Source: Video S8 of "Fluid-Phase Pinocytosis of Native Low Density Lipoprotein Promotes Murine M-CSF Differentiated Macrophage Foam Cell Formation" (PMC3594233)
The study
The authors grow macrophages from mouse bone marrow for about a week in the growth factor M-CSF, then use inhibitors and mutant mice to test which cell components matter for LDL uptake, cholesterol accumulation and macropinocytosis (uptake of fluid when membrane ruffles fuse with the plasma membrane, forming large vacuoles called macropinosomes).

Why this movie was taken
It is one of a set of four comparing drug vehicle, wortmannin, cytochalasin D and LY294002; this is the LY294002 movie. Wild-type (C57BL/6) macrophages were pretreated 30 min with the drug without serum or M-CSF, then filmed during 30 min in fresh serum-free medium with M-CSF (50 ng/ml) and 50 µM LY294002, an inhibitor of all classes of PI3-kinase. Single-panel phase contrast, 20X objective, 37°C, no fluorescent marker. One image every 10 s for 30 min (180 images; the file repeats frames). No clock or scale bar in the frames.

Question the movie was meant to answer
What do membrane ruffling and vacuole formation look like in macrophages exposed to M-CSF in the presence of this PI3-kinase inhibitor?

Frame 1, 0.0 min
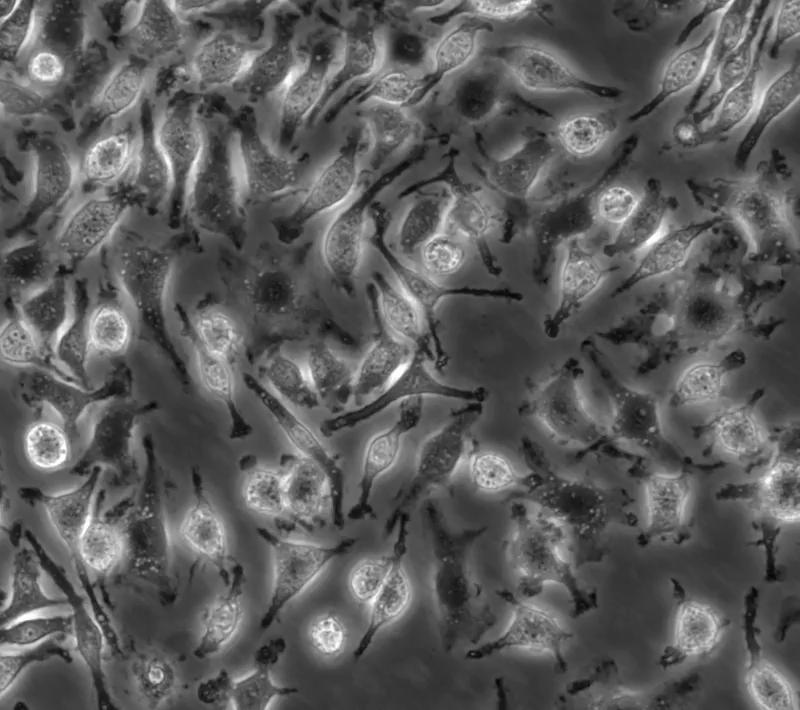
These are bone-marrow-derived macrophages, grown in M-CSF and then pretreated for 30 min with LY294002 in the absence of both serum and the growth factor. From other work, M-CSF activates its receptor CSF1R, and PI3-kinase is recruited to make PIP3 at the plasma membrane. Together with Rac and Arp2/3-driven actin assembly, this raises ruffles that curl into cups. A cup that seals becomes a macropinosome, carrying in fluid and any LDL dissolved in it; cup closure is the step usually found most dependent on PI3-kinase. Because the drug also blocks class III PI3-kinase, it may disturb endosome maturation too. The movie therefore asks whether M-CSF can still drive ruffling, vacuole formation, or both.

At the start, most macrophages are adherent and polarized, with spindle or branched bodies and thin processes ending in small, phase-dense, irregular tips, probably the actin-rich places where protrusion is possible. Others lie broadly flattened, and a minority are rounded and highly refractile, weakly attached or perhaps unhealthy. The cytoplasm is mostly granular with small vesicles; a few cells, including some rounded ones, already hold larger clear compartments, which cannot be credited to the new M-CSF. A single frame cannot show whether any edge is actively ruffling.

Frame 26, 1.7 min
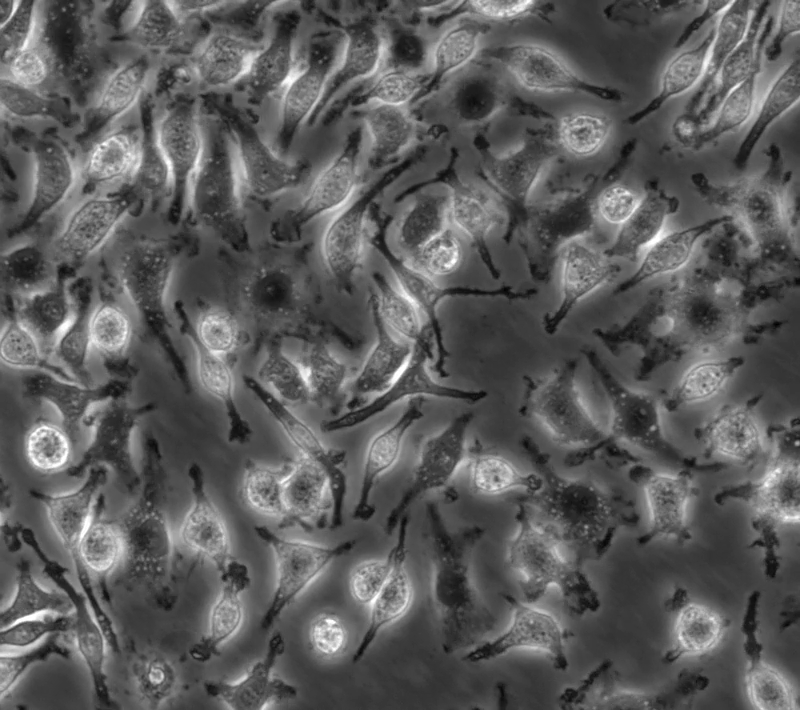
The macrophages are still ruffling in LY294002, so actin-driven protrusion at the cell edge has not been shut down. Between images tens of seconds apart, the irregular phase-dense tips change outline and curl while most cell bodies hold their position. This supports the earlier guess that the tips are protrusive sites. The bipolar cell in the lower left enlarges the dark, folded knob on its upper process, and a branched cell near the centre pushes a thin process slightly farther out.

One flattened macrophage briefly shows a bright curved fold over its body at about 1.1 to 1.4 min, which is largely gone by 1.7 min with no obvious large vacuole in its place. It could be a ruffle or cup that collapsed without sealing, but phase contrast cannot show closure. Rac and Arp2/3 activity that does not need PI3-kinase probably sustains this motion; in other macrophages, ruffles keep their rate and shape when LY294002 blocks PI3-kinase (PMC8355319). How much of it depends on M-CSF cannot be told here, because every cell receives the factor, and under two minutes is too short to judge vacuole formation.

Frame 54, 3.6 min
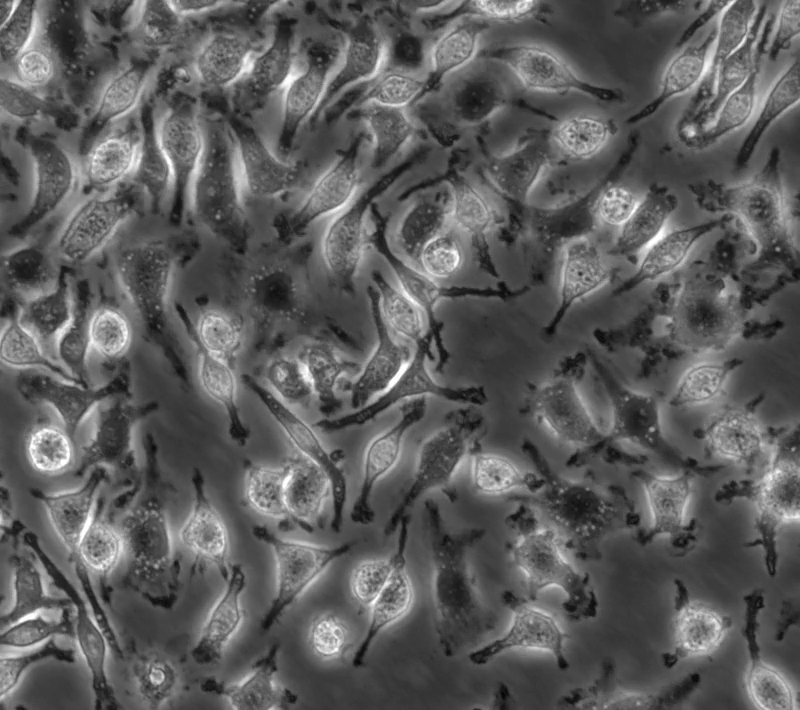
The macrophages keep cycling their actin at the edges: ruffles build in one place and collapse in another within a minute or two, while most cell bodies stay put. The lower-left bipolar cell, which had enlarged a folded knob, now loses it; the knob shrinks after about 2.3 min, leaving a narrower process with no obvious large vacuole behind, while the cell's opposite, lower end gains a dense folded ruffle. Meanwhile, the flattened neighbour with small bright vesicles around its nucleus gathers its diffuse lower margin into a dense, curved ruffle by 2.6 min and still holds it at 3.6 min. Its vesicles show no clear enlargement.

This fits ruffle assembly that tolerates PI3-kinase inhibition, with turnover probably driven by local actin assembly and disassembly. In one of two adjoining cells left of centre, a round, pale, bordered profile stands out at 3.4 to 3.6 min. It lies where a fainter oval outline was already visible at the start and had brightened briefly at about 2.3 min, so a nucleus coming into clearer contrast is likelier than a new vacuole, although a fold or cup passing over it is possible.

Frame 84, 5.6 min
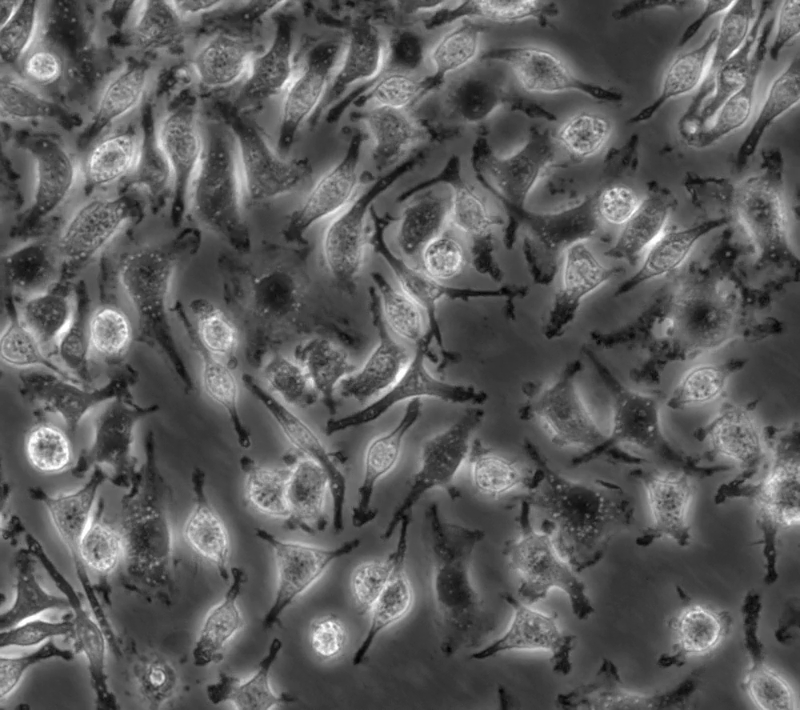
The macrophages keep making and dismantling ruffles, but the two candidates from the last note leave no lasting large vacuole. The flattened cell with perinuclear vesicles loses its dense lower ruffle from about 3.9 min, leaving only small, shifting fringes, while its vesicles stay about the same size. The pale round profile in one of the two adjoining cells fades by about 4.6 min. That weakens the case for a stable macropinosome there, although a collapsed cup, a shrinking vacuole or a nucleus losing contrast could all look like this.

Elsewhere, protrusion is still starting: a spindle-shaped macrophage right of centre broadens its narrow lower process into an irregular, dense, ruffled end by about 4.9 min and keeps it. Actin assembly has probably shifted between sites rather than declined. Ruffles that dissolve without large vacuoles are consistent with a block at cup closure, as known from other work, but small sealed vesicles could escape detection here.

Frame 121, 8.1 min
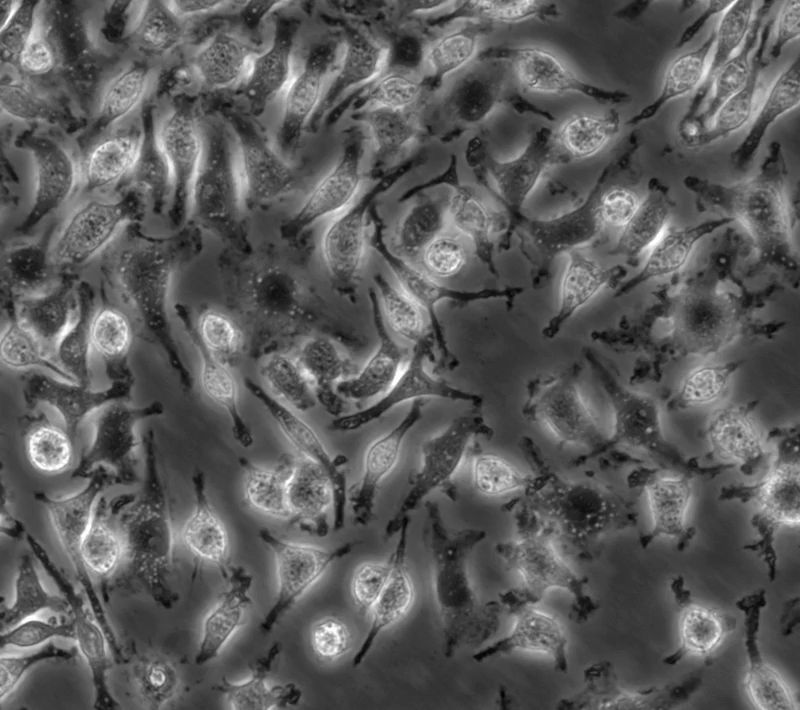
Ruffling continues to move around the cell edge, and within one macrophage it can be lost and rebuilt nearby. The flattened, roughly triangular cell left of centre carries a tightly curled ruffle at its upper corner at 5.6 to 6.0 min. The curl opens and breaks into irregular folds from about 6.4 min, and by 8.1 min a thin, dense arc borders its upper margin. No persistent large vacuole replaces the curl, and the small vesicles in the cell body do not clearly enlarge. The curl probably unfolded without sealing, while actin assembly resumed along the adjoining membrane; an overlapping neighbour could contribute to the arc.

The spindle-shaped macrophage right of centre has now lost the broad ruffled end noted earlier: its lower process is slim with a small knob, while a dense projection has grown from its opposite, upper side. Protrusive sites therefore remain temporary and can switch sides in LY294002. Ruffle turnover still does not visibly yield large macropinosomes, although small or short-lived ones remain possible.

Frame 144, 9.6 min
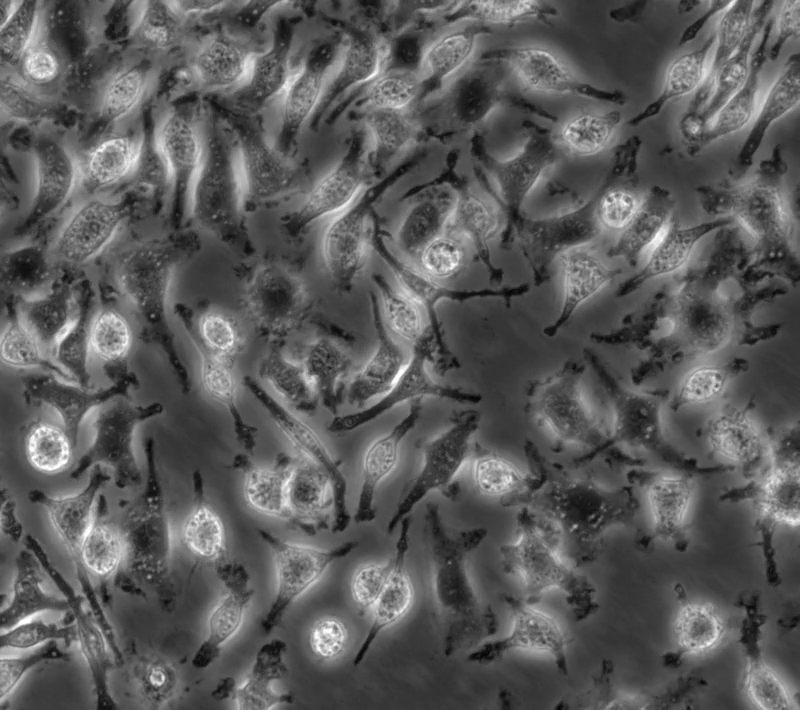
Ruffling continues, and two macrophages now give the best hint yet of compartments forming under LY294002. The drop-shaped cell in the lower left was finely granular at 8.1 min; from about 8.6 to 8.9 min it shows several small, round compartments near the base of its upper process and along its periphery. In the elliptical cell below the dark-centred cell on the right, round compartments become distinct from about 7.5 min and occupy both ends of the body by 9 min, the largest about a sixth of its length. All look dark against bright, thick bodies, so they could be vacuoles whose contrast is altered by cell thickness, such as small macropinosomes or endosomes swollen by class III PI3-kinase inhibition, or dense organelles. The drop-shaped cell rounds slightly, which could reveal existing compartments; the elliptical cell keeps much the same area. No cup is seen closing into them.

The drop-shaped cell's bipolar neighbour builds its folded upper end into a broad, dense ruffle, without a clear large vacuole. Farther up, the flattened cell with a dark centre loses much of its thin, spread margin, leaving ragged fringes by 9.6 min, probably local retraction. Ruffling still does not visibly lead to large bright vacuoles.

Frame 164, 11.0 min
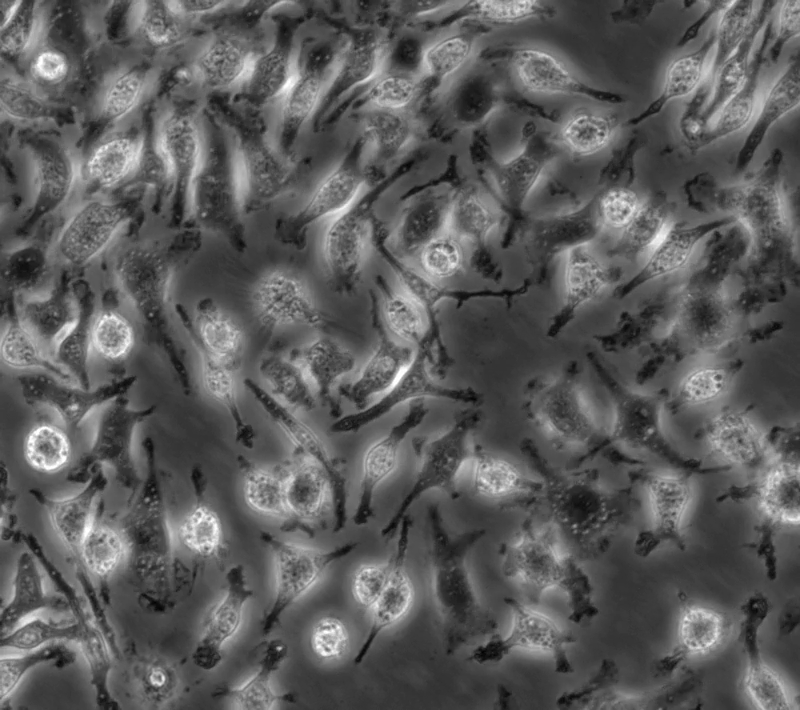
The flattened macrophage that was losing its margin now pulls in almost its whole spread body, so the earlier "local retraction" was the start of a cell-wide contraction. Its smooth dark centre becomes a brighter, granular mass abruptly between about 9.9 and 10.1 min, then grows more compact, with fine radial strands around it that are probably retraction fibres still anchored to the substrate. Actomyosin contraction with loss of adhesions is likely. Drug stress or early detachment is possible, and the coarse texture may come from thickening rather than new vacuoles.

A refractile rounded cell nearby loses its smooth bright rim and broadens slightly from about 10.5 min as it probably flattens, while a small dense knob persists above it. In the lower left, the bipolar cell switches ends: its broad upper ruffle shrinks to a slim process as its lower end builds a dense, folded ruffle by 10.2 to 11.0 min, and neither leaves a clear large vacuole. The drop-shaped cell's small compartments persist but do not grow into large ones. Shape change and ruffle turnover therefore continue without ruffles clearly becoming macropinosomes.

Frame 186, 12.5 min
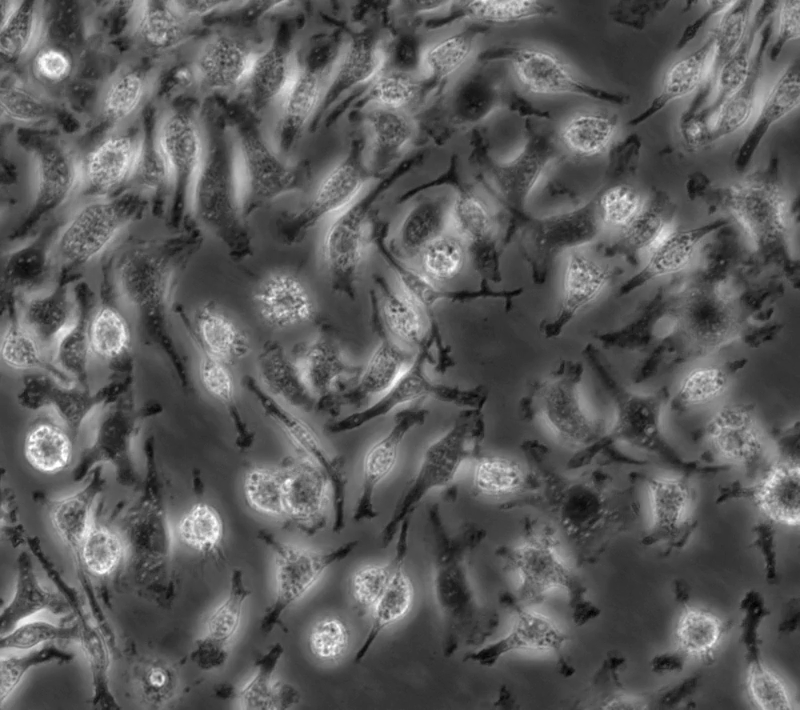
The contracting macrophage finishes pulling in: its remaining tail toward the lower right shortens from about 11.3 min and is gone by 12.0 min, leaving a compact, brighter, coarsely granular body with short radial spikes. This supports actomyosin contraction with loss of adhesion, and cell thickening still explains the coarse texture better than new macropinosomes. One neighbour stays protrusive. The long flattened cell to its left lines its thin upper margin with short dense ruffles by about 12.0 min, and the fold at its upper corner fans out into fine streaks by 12.5 min; the smooth pale area beyond is open substrate rather than a new sheet.

Above the contracted cell, a spindle-shaped macrophage carries an open curl on its lower tip at 11.0 to 11.3 min. The curl folds into a dense knob by about 11.7 min and leaves no large vacuole, again consistent with ruffles that collapse without sealing. The pale round profiles beside the dark-centred cell on the right have been there since the start, and a dark ruffle pushed into one of them at about 4.6 min, so they are probably gaps between the cell body and its folded margin rather than vacuoles.

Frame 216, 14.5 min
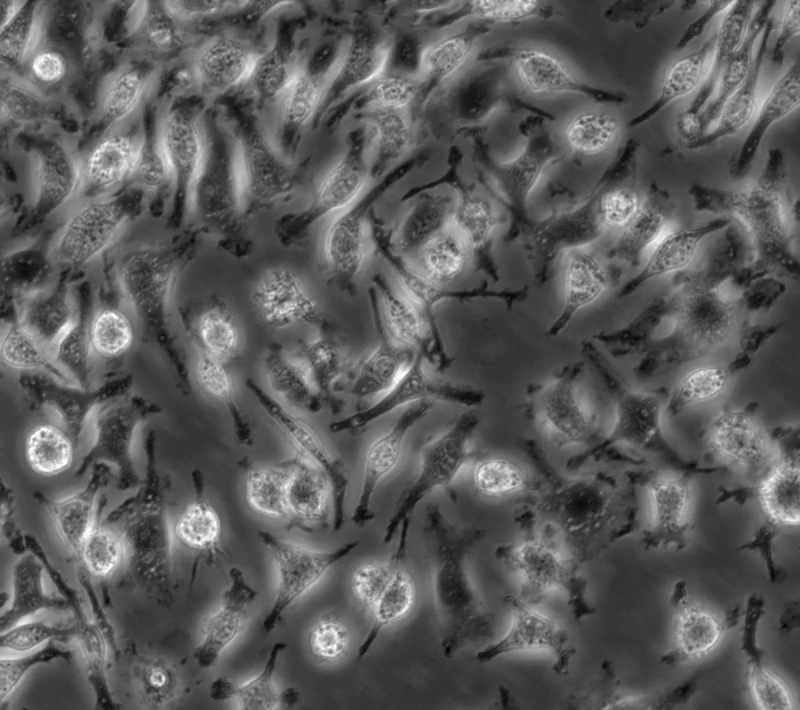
The macrophages keep relocating their protrusive edges without turning ruffles into obvious large vacuoles. In the left of the field, the long flattened macrophage lets the ruffles along its thin upper margin fade by about 13.1 min, while the streaked fold at its upper corner breaks into small dense folds. Actin probably disassembles along the margin as it assembles at the corner. In the lower left, the long vesicle-containing macrophage adds an irregular ruffle along its left flank by about 14.2 min, but its small vesicles do not clearly enlarge.

The drop-shaped cell beside it has become a bright, rounded body ringed by small dark compartments that are larger and more numerous than at 9.6 min; rounding may reveal them, but their persistence means they are not a passing flicker. It keeps its upper knob and shows longer fine strands below. These may be retraction fibres or new filopodia-like extensions, so strong rounding does not mean that it has fully detached. Among the cells right of centre, a pale, bordered loop at the top of one granular macrophage at 14.5 min could be an open cup, a fold or a vacuole; whether it persists will help distinguish these.

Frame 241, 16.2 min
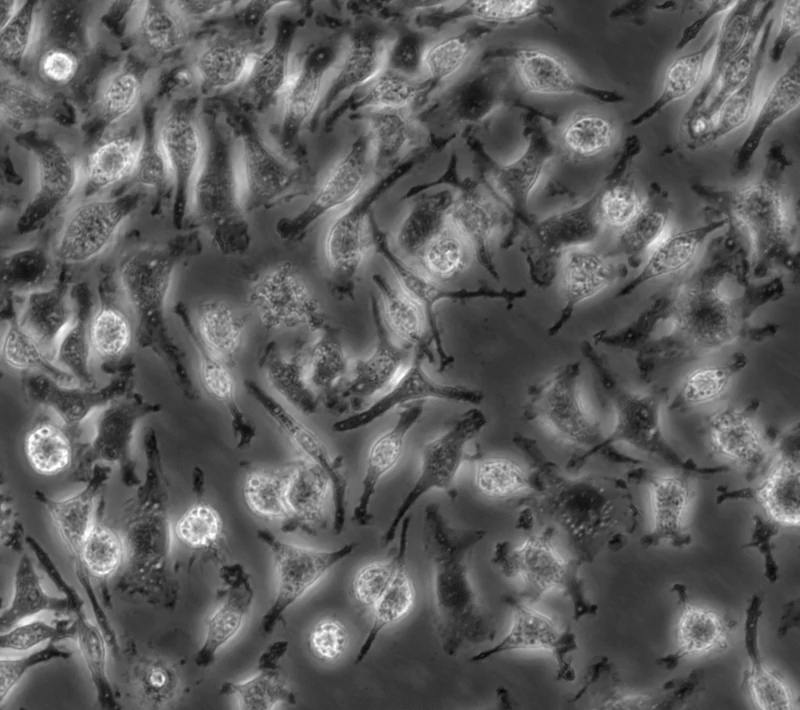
The macrophages can re-spread in LY294002, so the earlier cell-wide contraction was at least partly reversible. The compact, coarsely granular cell left of centre dims and widens, most clearly from about 15.4 min, and its granules separate. This argues against irreversible detachment and fits thickening as the source of its coarse texture. The rounded neighbour below it also dims and flattens behind a ragged margin, probably as new adhesions form and actin pushes the edge outward.

Above them, two neighbouring tips behave oppositely. A flattened, vesicle-containing macrophage opens its dense lower end into a broad, folded sheet by 15.9 to 16.2 min, while the adjacent spindle-shaped cell, whose curl had collapsed earlier, keeps its tip as a small compact knob with no large vacuole inside. The pale loop on the granular macrophage right of centre is no longer distinct from about 15.8 min, favouring a fold or unsealed cup, though a shrinking vacuole is possible. A pale profile beside the dark-centred cell on the right keeps its place and brightness; it still fits a gap enclosed by folds.

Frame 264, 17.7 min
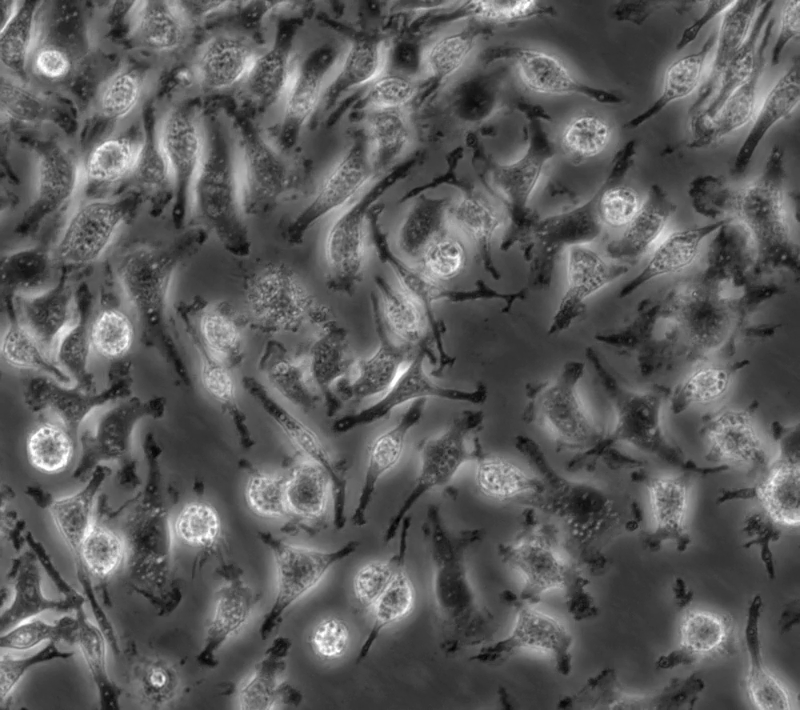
The macrophages keep shifting actin between their edges, and one gives an ambiguous sign of vacuole formation. In the dark spindle-shaped cell just below centre, round, bordered compartments were already present in the body at 14.5 min and remain; by 17.7 min a cluster of smaller ones also appears where the body narrows into its lower process. They could be macropinosomes or endosomes swollen by class III PI3-kinase inhibition, and a change in cell thickness could also reveal existing vesicles; no cup is seen closing into them.

The pale profile beside the dark-centred cell on the right becomes irregular as dark folds indent it, strengthening the reading as a gap between folds.

The long vesicle-containing macrophage in the lower left gathers its diffuse lower margin into a dense ruffle from about 17.0 min. The rounded cell beside it largely withdraws its upper knob, and the flattened macrophage whose end had opened into a folded sheet draws it into a compact club. The formerly contracted cell continues to flatten. Ruffling thus persists without obvious large phase-bright vacuoles.

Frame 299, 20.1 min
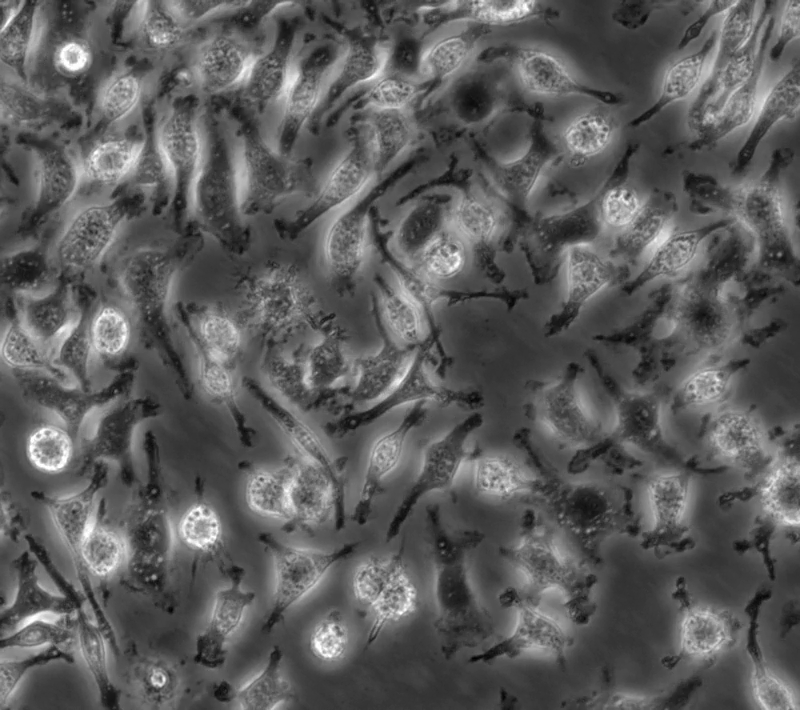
The macrophages keep remodelling their edges, and the newest vacuole candidate only partly lasts. The spindle-shaped cell just below centre loses the cluster of small compartments at the base of its lower process by about 18.9 min, but the larger bordered compartments in its body are still there at 20.1 min. They neither grow nor multiply clearly, so they are probably pre-existing; the lost cluster could have shrunk, left focus or moved.

Of two adjoining rounded macrophages at lower centre, the lower right one turns from smooth-edged to coarsely granular and lumpy from about 18.9 min, while its partner changes much less. Its lower process shortens and thins between about 18.3 and 20 min, and the upper process thins to a thread. This resembles the earlier cell-wide contraction, so actomyosin contraction with weakening adhesion is likely; drug stress remains possible.

The previously contracted cell left of centre continues to flatten, gaining a darker middle and dense folds at its lower right edge by 20.1 min, evidence that re-spreading cells resume ruffling. The long vesicle-containing macrophage in the lower left largely loses its lower ruffle, leaving no obvious large vacuole.

